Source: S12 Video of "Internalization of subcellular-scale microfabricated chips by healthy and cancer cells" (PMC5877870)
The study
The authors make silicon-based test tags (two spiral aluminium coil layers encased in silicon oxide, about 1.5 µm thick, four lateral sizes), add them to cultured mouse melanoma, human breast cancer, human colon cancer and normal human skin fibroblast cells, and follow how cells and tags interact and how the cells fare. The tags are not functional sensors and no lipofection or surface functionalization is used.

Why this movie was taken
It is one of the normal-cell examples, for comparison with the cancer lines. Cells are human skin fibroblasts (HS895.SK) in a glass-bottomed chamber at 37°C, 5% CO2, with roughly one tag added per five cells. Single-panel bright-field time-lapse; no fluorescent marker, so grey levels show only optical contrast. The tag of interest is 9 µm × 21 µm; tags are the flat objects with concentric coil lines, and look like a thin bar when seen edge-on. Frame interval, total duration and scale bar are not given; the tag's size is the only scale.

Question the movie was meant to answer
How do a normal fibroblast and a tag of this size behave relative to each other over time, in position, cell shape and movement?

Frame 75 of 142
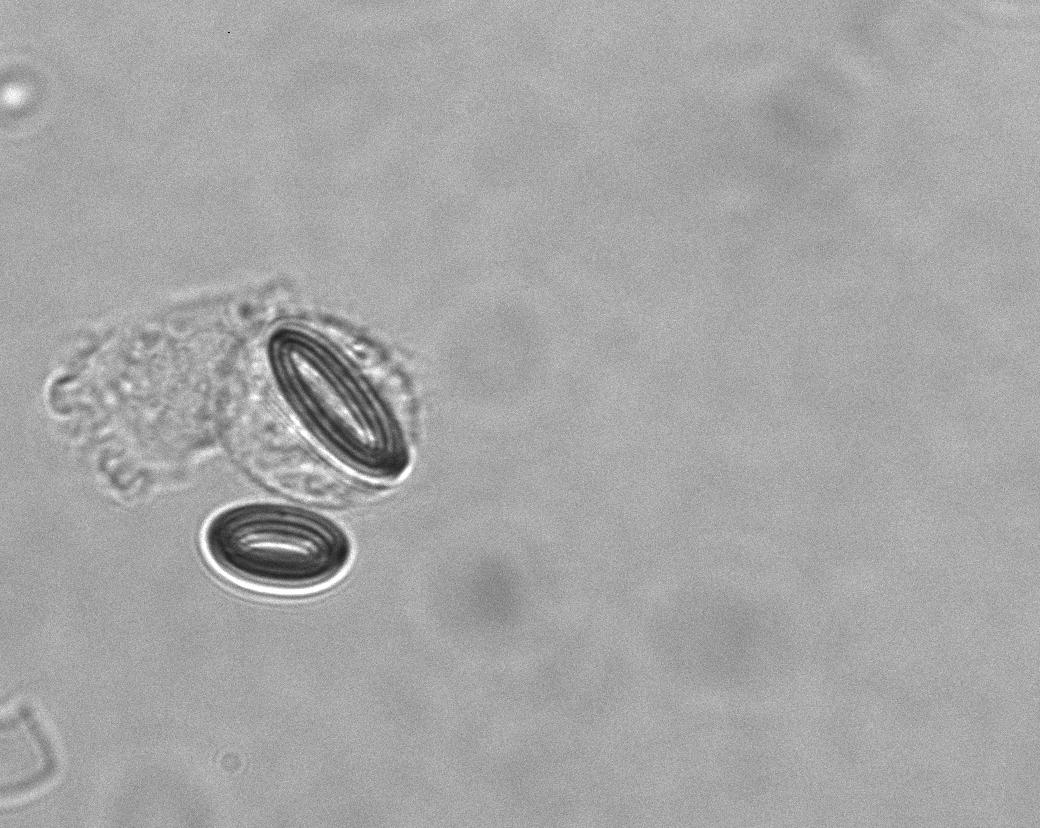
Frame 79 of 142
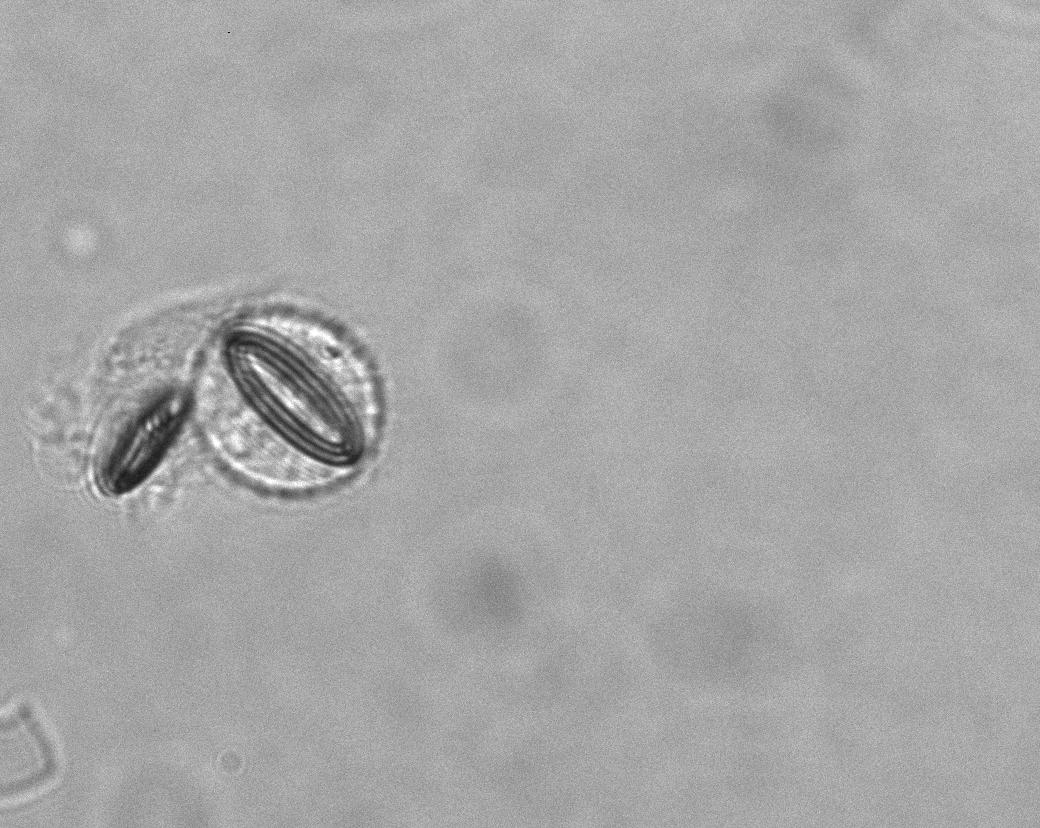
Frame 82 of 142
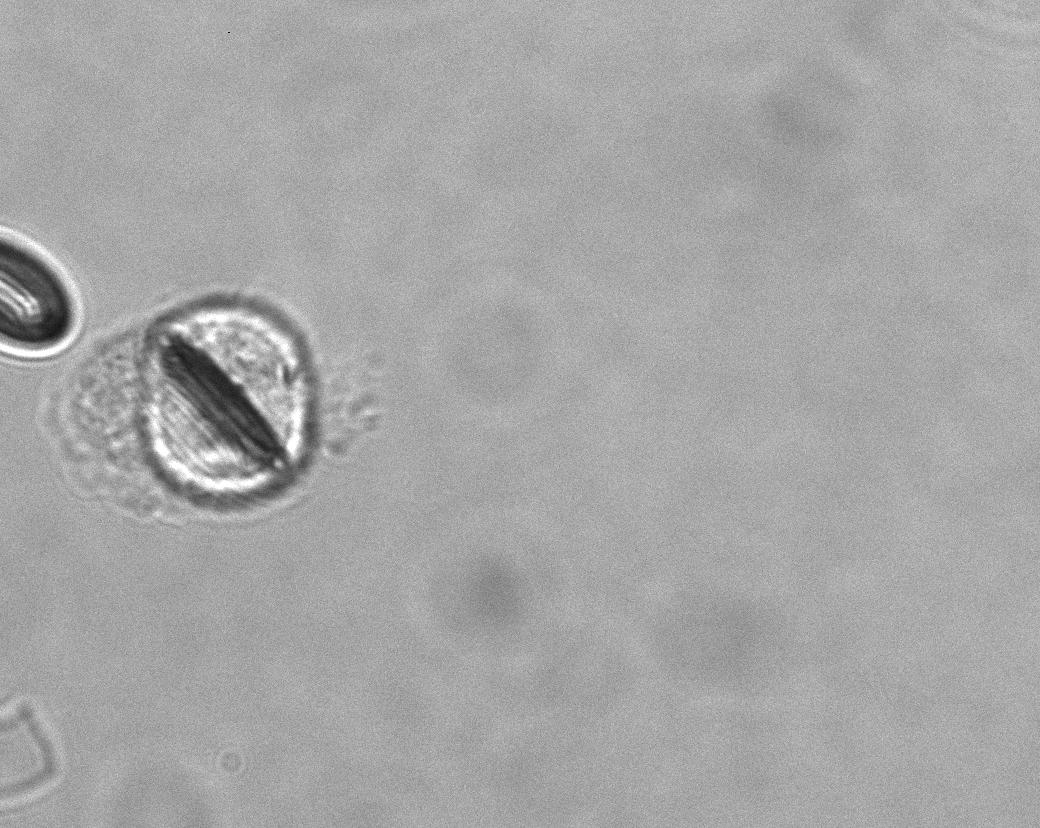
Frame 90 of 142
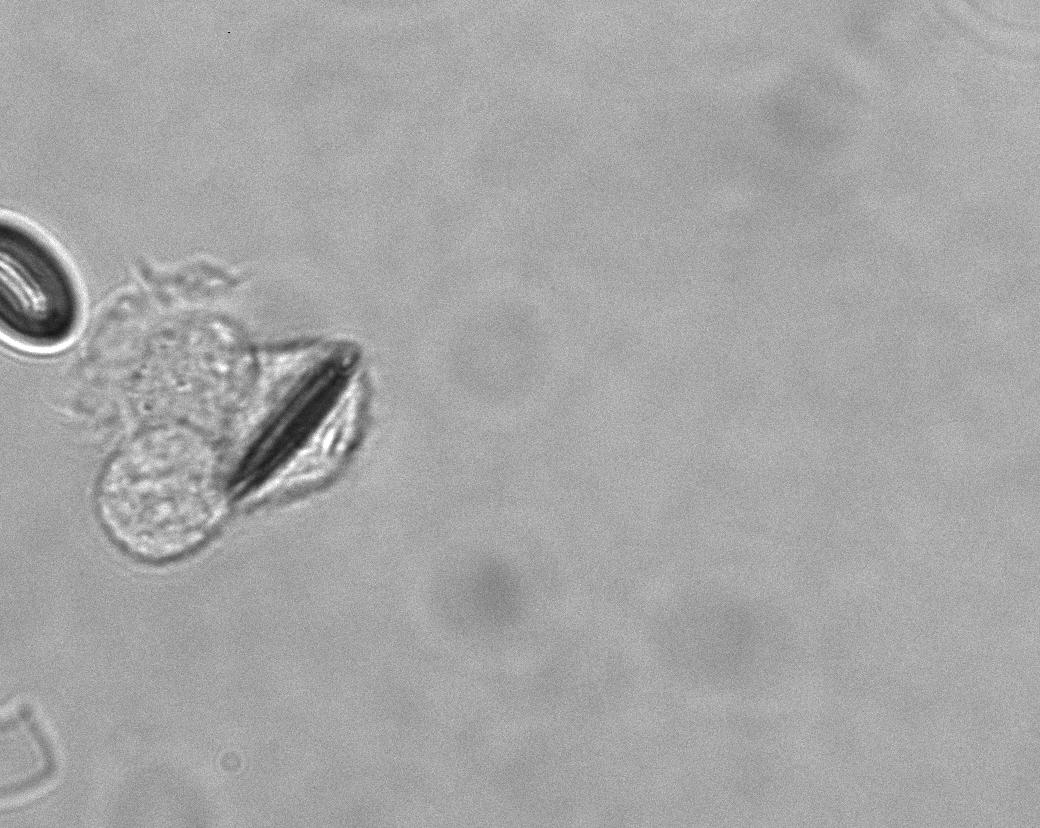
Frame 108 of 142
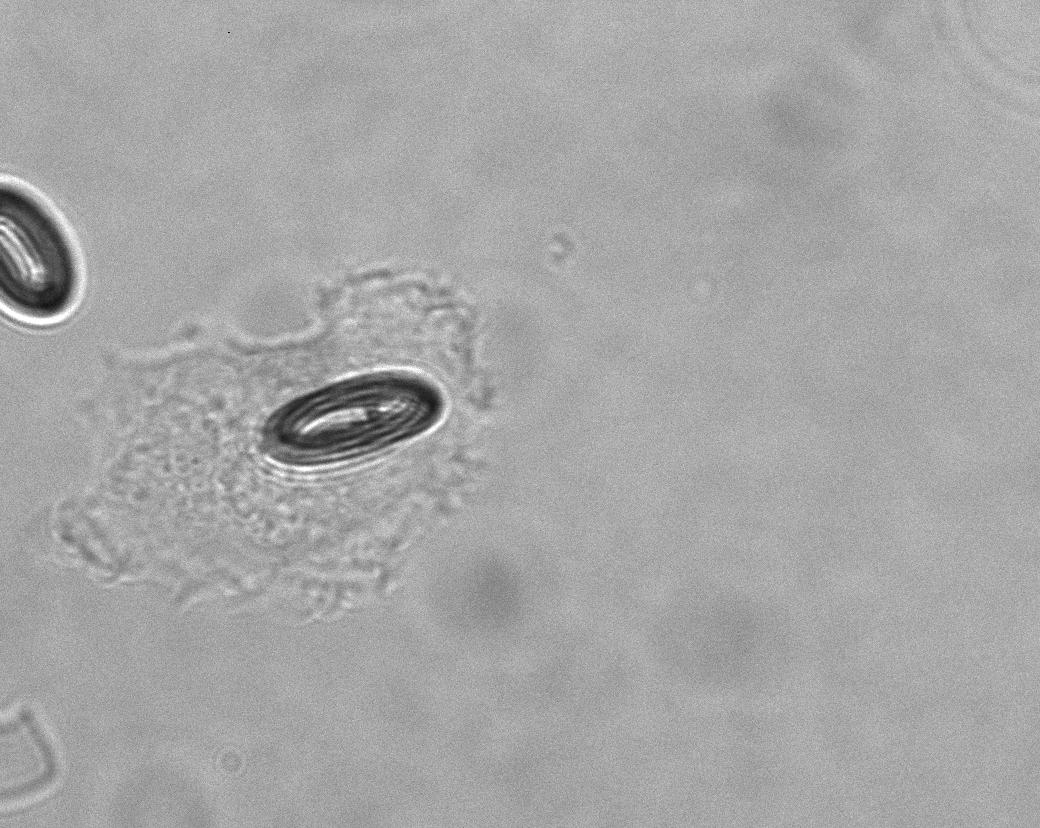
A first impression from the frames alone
A tag-bearing sphere constricts into two lobes around the tag, then all outlines merge into one sheet. Seen: a nearly spherical body holds the tag at 79-82. By 85 a tag-free sphere protrudes beyond one tag end, and by 89-90 there are three outlines: the sphere, a granular body with a ragged sheet, and a tented tag-bearing part. By 97 one rounded contour encloses them, with traces of an arc or seam until about 101-105, and then one spread sheet migrates. Inference: options are two overlapped cells sliding apart and back, a large cortical protrusion squeezed out beside the plate and reabsorbed, cytokinesis blocked or reversed by a rigid object in the division plane, transient cell-in-cell engulfment, or fusion. Overlap is simplest, but none is excluded, and a plate that makes a fibroblast binucleate would matter for safety claims about intracellular chips.

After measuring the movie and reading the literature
A fibroblast probably divides around a chip
In one movie, one skin fibroblast carrying a 21 µm chip rounds up and pinches into two lobes of roughly similar volume while the chip lies across the pinch, as in ordinary cell division; its outlines, and those of what looks like a neighbour, then blur into one sheet, so the movie cannot show whether it was a completed division.

What cannot be tested comes first: there is no DNA or membrane label and no frame interval, and no chromosomes, midbody or nuclei could be identified in bright field. This is one event in one cell.

The shape change is real. A tag-bearing fibroblast becomes a smooth sphere at frames 78-82, leaving granular residue on the substrate, acquires a waist at 83, is a dumbbell at 84 with the tag across the waist, and by 85 has a tag-free sphere beside one tag end.

The first reader thought overlap simplest. For the pinch itself, measurement favours division. Ellipse fits give about 4350-4410 µm³ for the sphere and 1700-1920 µm³ for the tag-free lobe, 41-47% of the cell once the tag is subtracted; one tag-free division in the melanoma movie S5 gives 51%. Against this, circle fits on the dumbbell itself were poor and their volumes do not add up, and the tag-bearing lobe could not be measured. S5 also holds the direct comparison: at 157-163 a tag-bearing melanoma cell pinches with the tag spanning the furrow and becomes a tented tag-bearing daughter beside a rounded tag-free one, much as here at 89-91. That the fibroblast event is mitosis remains inference, about 70%.

The third outline, the granular body, is probably a neighbour. A separate tag-free ball 13.1-13.5 µm wide is present from frame 1 and the granular body is of similar size, but that fit is weak and the ball was not tracked through the overlap.

The merging is seen, its meaning is not. Boundaries fade between 91 and 94, with a notch or arc until 97-105, and one sheet moves as a unit to the end. The same movie has an earlier case that reversed: at 48-57 two domes lose their boundary under one sheet, and by 72-82 the tag-bearing part is again a closed outline beside a granular sheet. Vanishing outlines are therefore not evidence of fusion here. In S5, daughters stayed distinct after 2 of 2 divisions. No separation is seen in this movie after 94, so a regressed furrow is not excluded.

The paper says only that S12 monitors a healthy cell after uptake; it claims division for tagged cancer cells, and the three fibroblast figures do not show this event. Fibroblasts dividing with 15 µm resonators and a chip-bearing HeLa cell dividing are published, and 20 µm fibres in the contractile ring are known to give binucleate cells. The likely event is a new example of a known kind; a plate-induced binucleate fibroblast stands at about 14%.

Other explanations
(1) Division whose furrow regresses because the plate stood in it, leaving a binucleate cell, about 15%. For: the tag crosses the waist at 84, boundaries vanish by 94, the final sheet has no visible seam. Against: by 85-91 the tag has moved into one lobe and the sphere's outline looks closed; S5 kept separate daughters from the same tag position. Untested: nuclei.
(2) Non-mitotic cortical protrusion squeezed out and reabsorbed, about 15%. For: reabsorbed in about 8 frames, no chromatin proven, lobe somewhat under half. Against: preceding spherical rounding, lobe volume near half, likeness to S5.
(3) Two overlapped cells sliding apart and back, no division, about 10%. For: two bodies from frame 1; the tag-bearing body measures about 3560-3760 µm³ at 10-17 but about 4370 at 80-82, so the later sphere could hold extra material (rough early fits; growth or fit error would also do). Against: the granular neighbour is still outside while the sphere pinches, giving three outlines.
(4) Cell-cell fusion or cell-in-cell, about 5%: no engulfed outline or vacuole seen, and the 48-57 merge reversed.
(5) Focus or splicing artefact: rejected for the pinch; focus and thinning probably contribute to the loss of seams.

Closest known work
Nearest for the division: PMC5244359 (passages opened): 3T3 fibroblasts with 15 µm spherical resonators, 30 divisions with one resonator, which passes to a daughter. Same: a fibroblast dividing with a large internal object. Differs: sphere, not a 21 µm plate; lipofectamine-aided uptake; no merging in the passages read. Nearest for the blocked-furrow reading: PMC4910772 (passages opened): about 20 µm nanotube fibres stay in the contractile ring and give binucleated cells, about 5 µm fibres pass to a daughter; it cites Jensen et al. for 15-50 µm crocidolite (not opened). Differs: chromosome labels, fibres, a cancer line. PMC5877870 (source, opened): the same tag size in dividing melanoma (S5), daughters stay separate. PMC8446022 (passages opened): HeLa cell with an internalized barcode chip divides, chip stays with one daughter. PMC5127043 (search result only): nanoparticles and binucleated macrophages. What is left as new: only the same kind of event, probable and in 1 cell, with a flat 21 µm chip in a normal human fibroblast.

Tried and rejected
Texture-threshold segmentation for spread area overran the cell border, so no area numbers are used. A first RANSAC ellipse run printed nothing; replaced by trimmed ellipse fits. Circle fits on the dumbbell at 83-84 do not conserve volume and have inlier fractions 0.47-0.61: reported, not relied on. The high-pass search for nuclei or a seam in 107-142 found none; no known nucleus was recovered by the same view, so this absence is not evidence. S11 shows a tag-bearing cell and a granular tag-free body meeting at 206-275 with outlines hard to separate: ambiguous, not counted.

